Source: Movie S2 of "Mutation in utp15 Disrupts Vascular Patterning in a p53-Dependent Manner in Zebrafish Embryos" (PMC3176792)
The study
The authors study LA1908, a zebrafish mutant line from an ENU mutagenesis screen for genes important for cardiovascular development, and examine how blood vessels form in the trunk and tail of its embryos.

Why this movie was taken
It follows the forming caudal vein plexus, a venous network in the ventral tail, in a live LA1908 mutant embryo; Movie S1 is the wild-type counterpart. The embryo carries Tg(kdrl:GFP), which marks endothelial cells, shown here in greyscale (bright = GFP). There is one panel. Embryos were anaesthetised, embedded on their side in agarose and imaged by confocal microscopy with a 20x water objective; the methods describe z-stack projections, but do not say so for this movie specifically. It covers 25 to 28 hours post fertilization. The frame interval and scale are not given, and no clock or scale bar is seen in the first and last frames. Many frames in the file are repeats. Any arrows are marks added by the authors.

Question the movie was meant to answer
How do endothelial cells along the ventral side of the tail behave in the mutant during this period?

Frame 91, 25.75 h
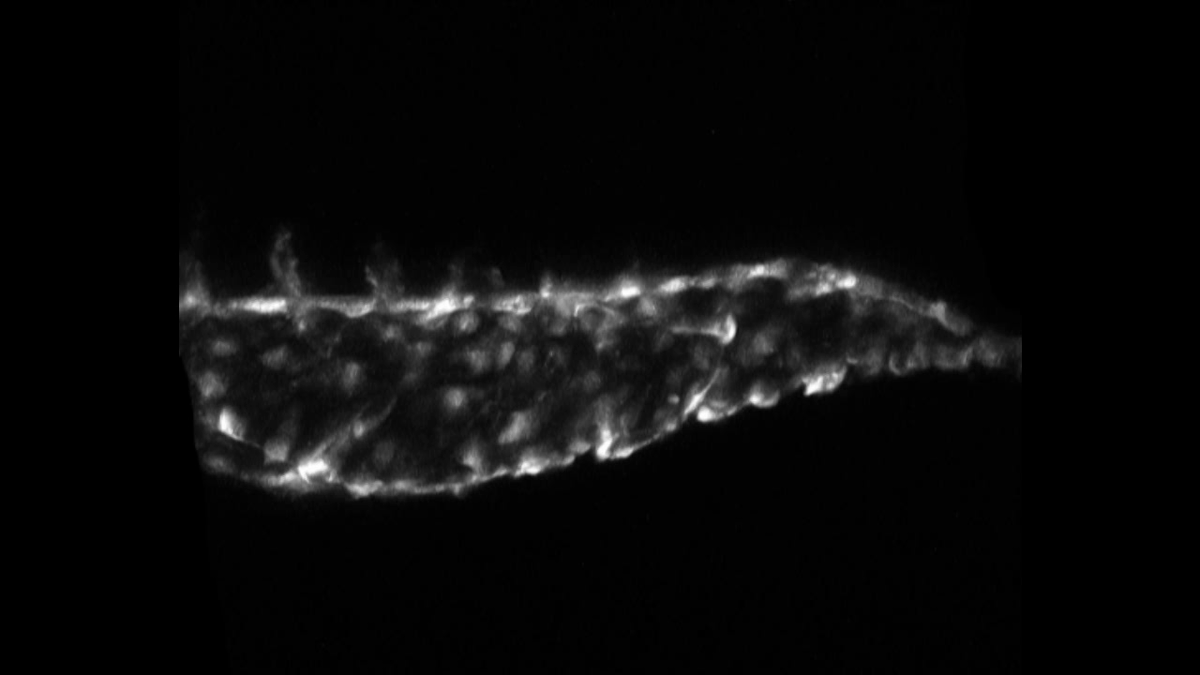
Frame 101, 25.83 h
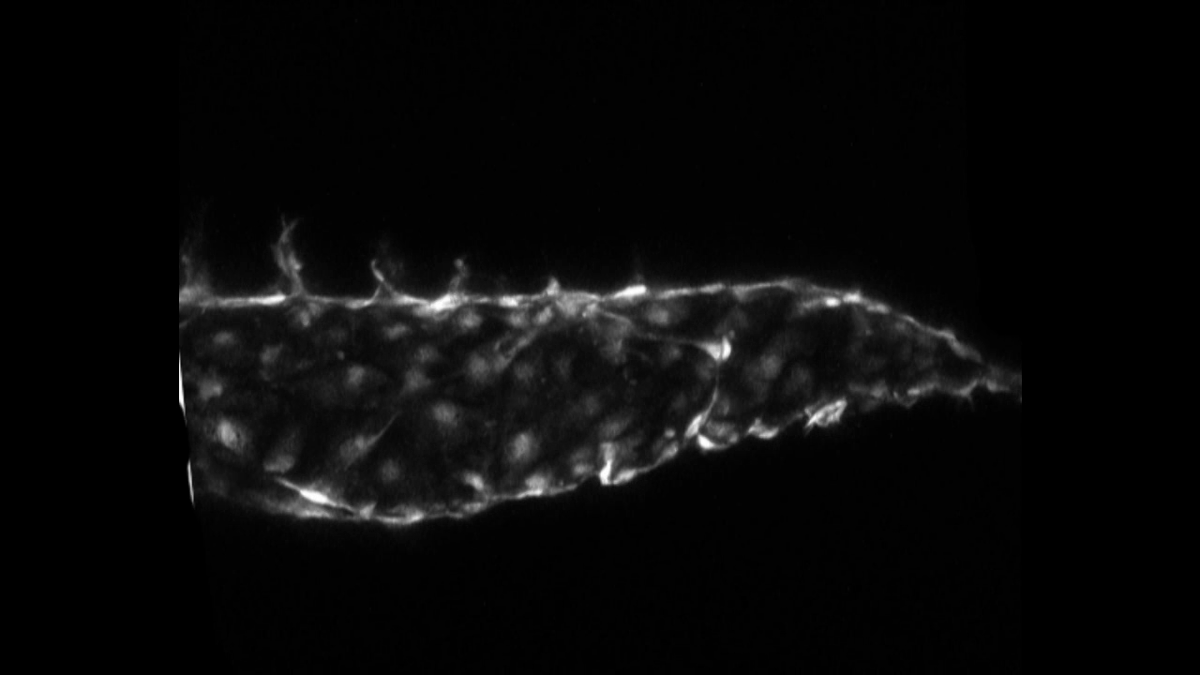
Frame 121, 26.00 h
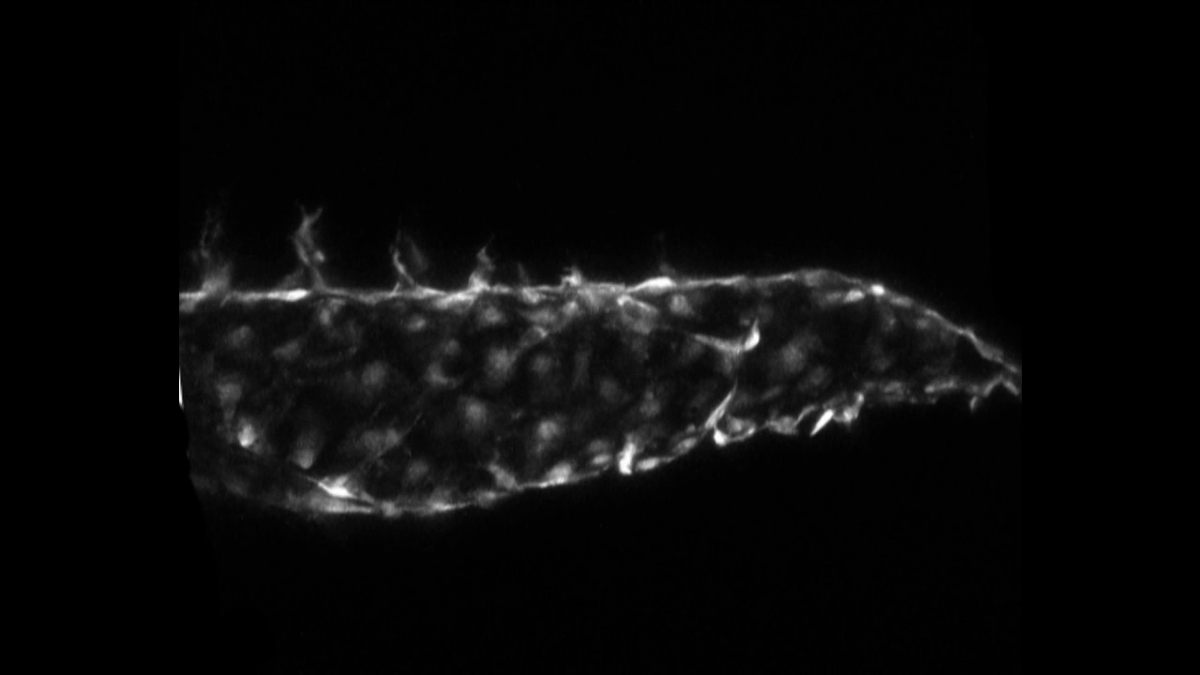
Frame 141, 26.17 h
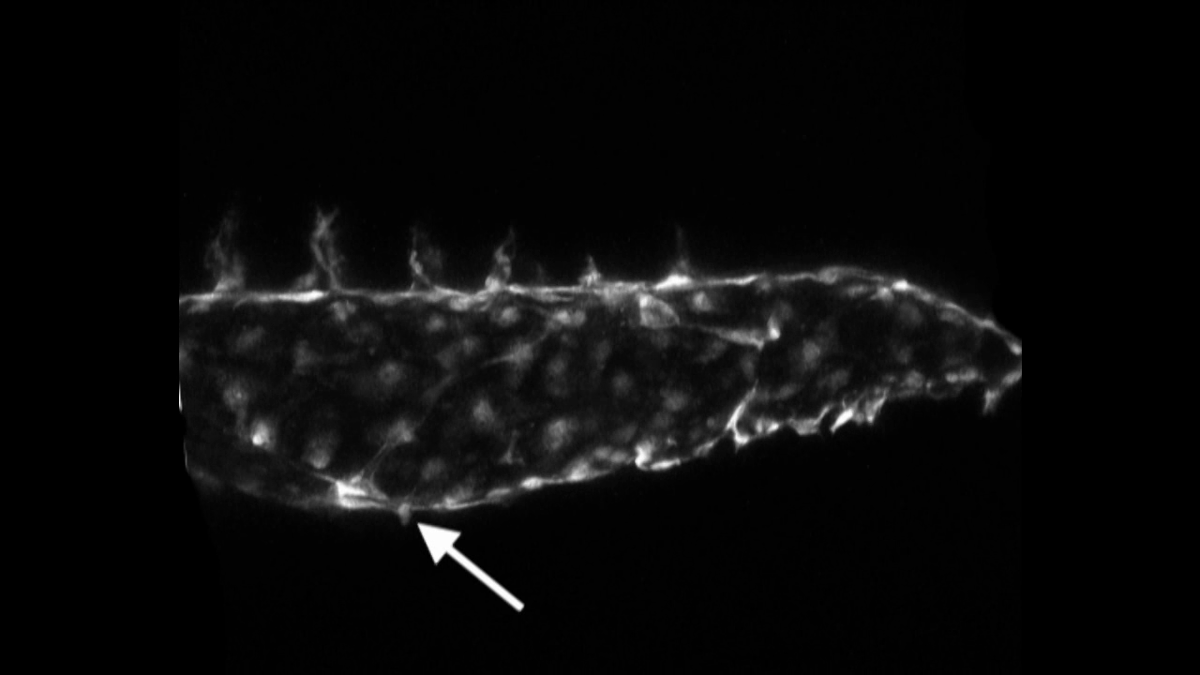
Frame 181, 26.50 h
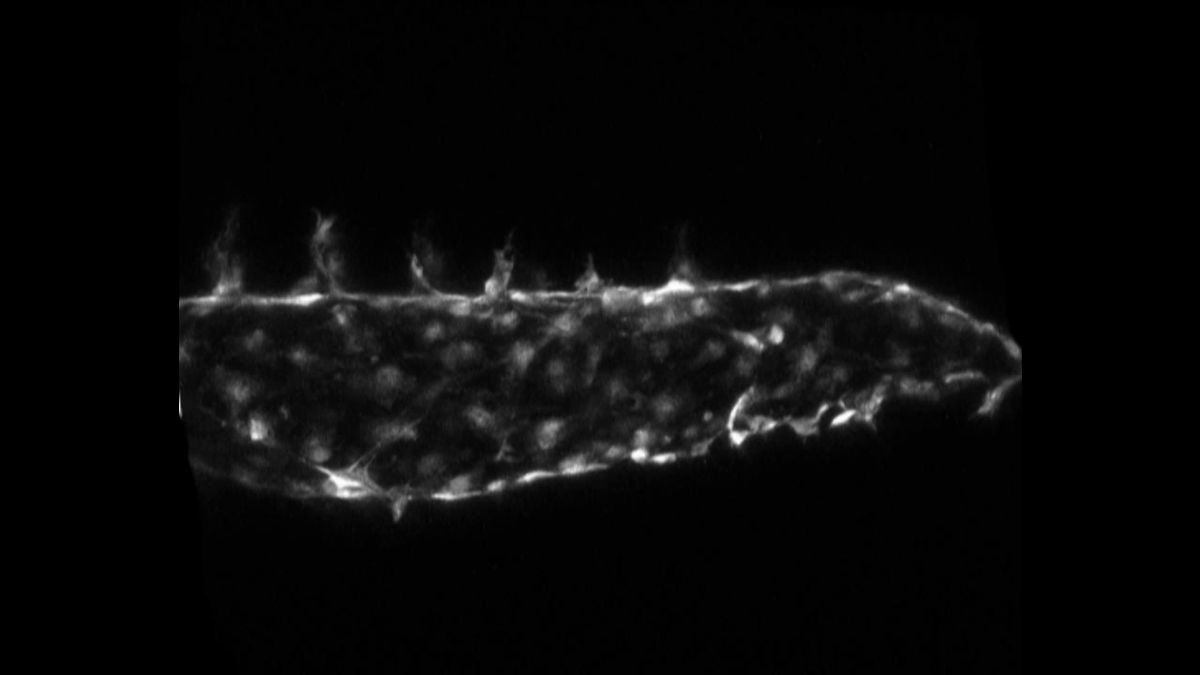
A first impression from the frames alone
The most durable ventral spike seems to come from the cell that earlier bridged inward, after that bridge broke. Seen: at 25.75-25.94 h a spindle cell at the ventral margin points dorsally and a thin strand joins it to the bright inner cell, which connects to the dorsal endothelium. The strand is faint or broken by 26.00-26.17 h. At about 26.5 h the cell at this place is a bright crescent with its thick end ventral, and from 27.00 h it carries the long ventral spike. Its axial position relative to the bright inner cell and the nearest dorsal sprouts stays similar throughout, so it is probably one cell. Inference: this cell reversed polarity from inward to ventral after losing an inner contact. Established: other work reports that venous cells must detach from neighbours to migrate in this plexus. If so, retained inner or axial contacts, rather than weak protrusion, could hold the other ventral cells in place. The notes describe the bridge and the spike separately and do not link them.

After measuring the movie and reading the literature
Inner strand fades before a ventral spike grows
In one mutant zebrafish tail, a strand joining the lower vessel edge to inner vessel cells fades before a downward spike lengthens next to it, but the spike starts from a separate bright body, the inward arm stays, and a neighbouring spike with no such strand lasts about as long.

The first reader proposed that one venous cell in the LA1908 tail bridged inward, lost that bridge, reversed polarity and grew the most durable ventral spike. Strand loss followed by spike elongation is real at one site, 1 of the 2 long-lived spikes tracked. That one cell did both, or that one event caused the other, could not be tested: the GFP is cytoplasmic, the images are probably projections, and there is no junction marker or cutting experiment.

The movie holds 27 distinct images, with arrowed ones held longer. The bridge starts as a broad bright column in frames 1-51. Its weakest point falls from 63-100 to 33-40 at frames 81-111, 30 at 121 and 18 at 231, where controls reach 26; values between (26, 36, 23, 29) fluctuate. This is gradual thinning, not a dated rupture.

At the ventral end a dorsally pointing spindle and a separate foot are resolved, with a saddle of 0.37 to 0.53 of the weaker peak in frames 81-111. It rises to 0.74 by 141, so two lobes of one cell remain possible. The spike grows from the foot: 7-14 px in frames 121-201, 20 at 231, 38 at 241, then 23-34. The spindle's inward arm is visible in 171-341, and in 301-341 a bright path reaches 70 px inward while the spike is long (66-84 against controls of 18-38). An arm that stays argues against polarity reversal.

The spike is not uniquely durable. The next caudal spike is present in 13 of 13 images from frame 141 and shows no inner strand above control in 121-241; the foot's spike lasts 14-15 images and is taller. In wild-type Movie S1 the one long-lived spike tracked keeps inward continuity in 15 of 15 images, though its crowded plexus makes this control weak.

The simplest account is ordinary caudal sprouting, where some mutant tip cells persist, beside a thinning column. The paper says mutant tip cells emerge, retract and 'rarely' mature, and Fig 1D marks three caudal tip cells in a 30 hpf mutant. Neither the passages read nor the figures opened mention the bridge. That plexus cells must detach from neighbours to migrate is published for bcar1 mutants. What is left is one example of order in time, with a neighbouring counterexample, in one embryo. It cannot show that inner contacts hold other ventral cells back. Mosaic membrane labelling with a junction reporter would be needed even for the weaker version.

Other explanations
1. One cell with a dorsal arm and ventral foot, which lengthens ventrally after its inner strand thins, without reversing polarity. About 15%. For: S and F look continuous from 141 on, and the order fits. Against: separation at 81-111; a 7-14 px ventral bump already at 121-171, overlapping the strand's last traces; 1 of 2 spikes.
2. True polarity reversal of the bridging cell caused by loss of its inner contact (the first reader's claim). About 2%. Against: the dorsal arm persists in 171-341; the neighbour spike had no resolved strand; the wild-type spike keeps inner continuity.
3. The strand left the projected volume or became too dim (about 5%). For: apparent focus or depth shift at 81-101 (visual). Against: steady decline from 41 to 231.
4. Strand lost because an inner column cell rounded or died (about 3%). For: the inner cell rounds up. Against: the paper says apoptotic endothelial cells in trunk and tail are not increased (Fig 3D' viewed). No death marker in this movie.
5. Release from the rostral margin neighbour. Only a lead: a dark notch is clear in 241-331, but the bottleneck to that neighbour showed no step (52 at 231, 41 at 241, 45 at 271; 37-50 before). Rivals 3-5 could coexist with the best explanation.

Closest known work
Nearest: PMC7518251 (bcar1/P130Cas; passages opened). Mutant venous cells of the same plexus do not detach efficiently from neighbours, make fewer filopodia and extend less ventrally. Same: retained contacts limit ventral migration. Differs: another gene, shown by comparing mutants. Left as new: only one unproven example of strand thinning before spike elongation in a utp15 mutant.
PMC6026200 (plexus sprouting and intussusception; passages opened): sprouts grow into avascular tissue from 24 hpf and join by about 28 hpf. Same: normal ventral sprouting. Differs: no detachment history of single cells in passages read.
PMC3176792 (source; passages opened): transient ventral sprouts and caudal tip cells at 30 hpf.
PMC9325957 (Ifi30 in plexus sprouting; abstract only) and PMC4275597 (vein-derived tip cells that change migration direction in regenerating fin; abstract only): related behaviours, other settings.

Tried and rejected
Perpendicular ridge-minus-flank contrast: inconclusive; it scored low at frames 101-111, where the strand is plainly visible, because the strand curves and dim nuclei lie beside it. Minimum-cost path intensity: replaced by the corridor bottleneck, which recovers the obvious column in frames 11-51 as a positive control. Bottleneck to the rostral neighbour: no step at 241. Inward-path test at spike bases: informative for F in 301-341 and for the neighbour in 121-241, but for F in 171-271 it gave only 18-29, within controls, although the arm is visible by eye, because the 70 px target lies beyond the arm; the neighbour rose to 36-45 in 341-361. Wild-type inward paths exceed controls only weakly, because adjacent plexus sites are also bright. Contour peaks from arrows, image edges and detached fragments (above about 60 px) were ignored. Spike links use the position relative to F, set by eye. Pixel heights were not compared between movies, because scales differ.

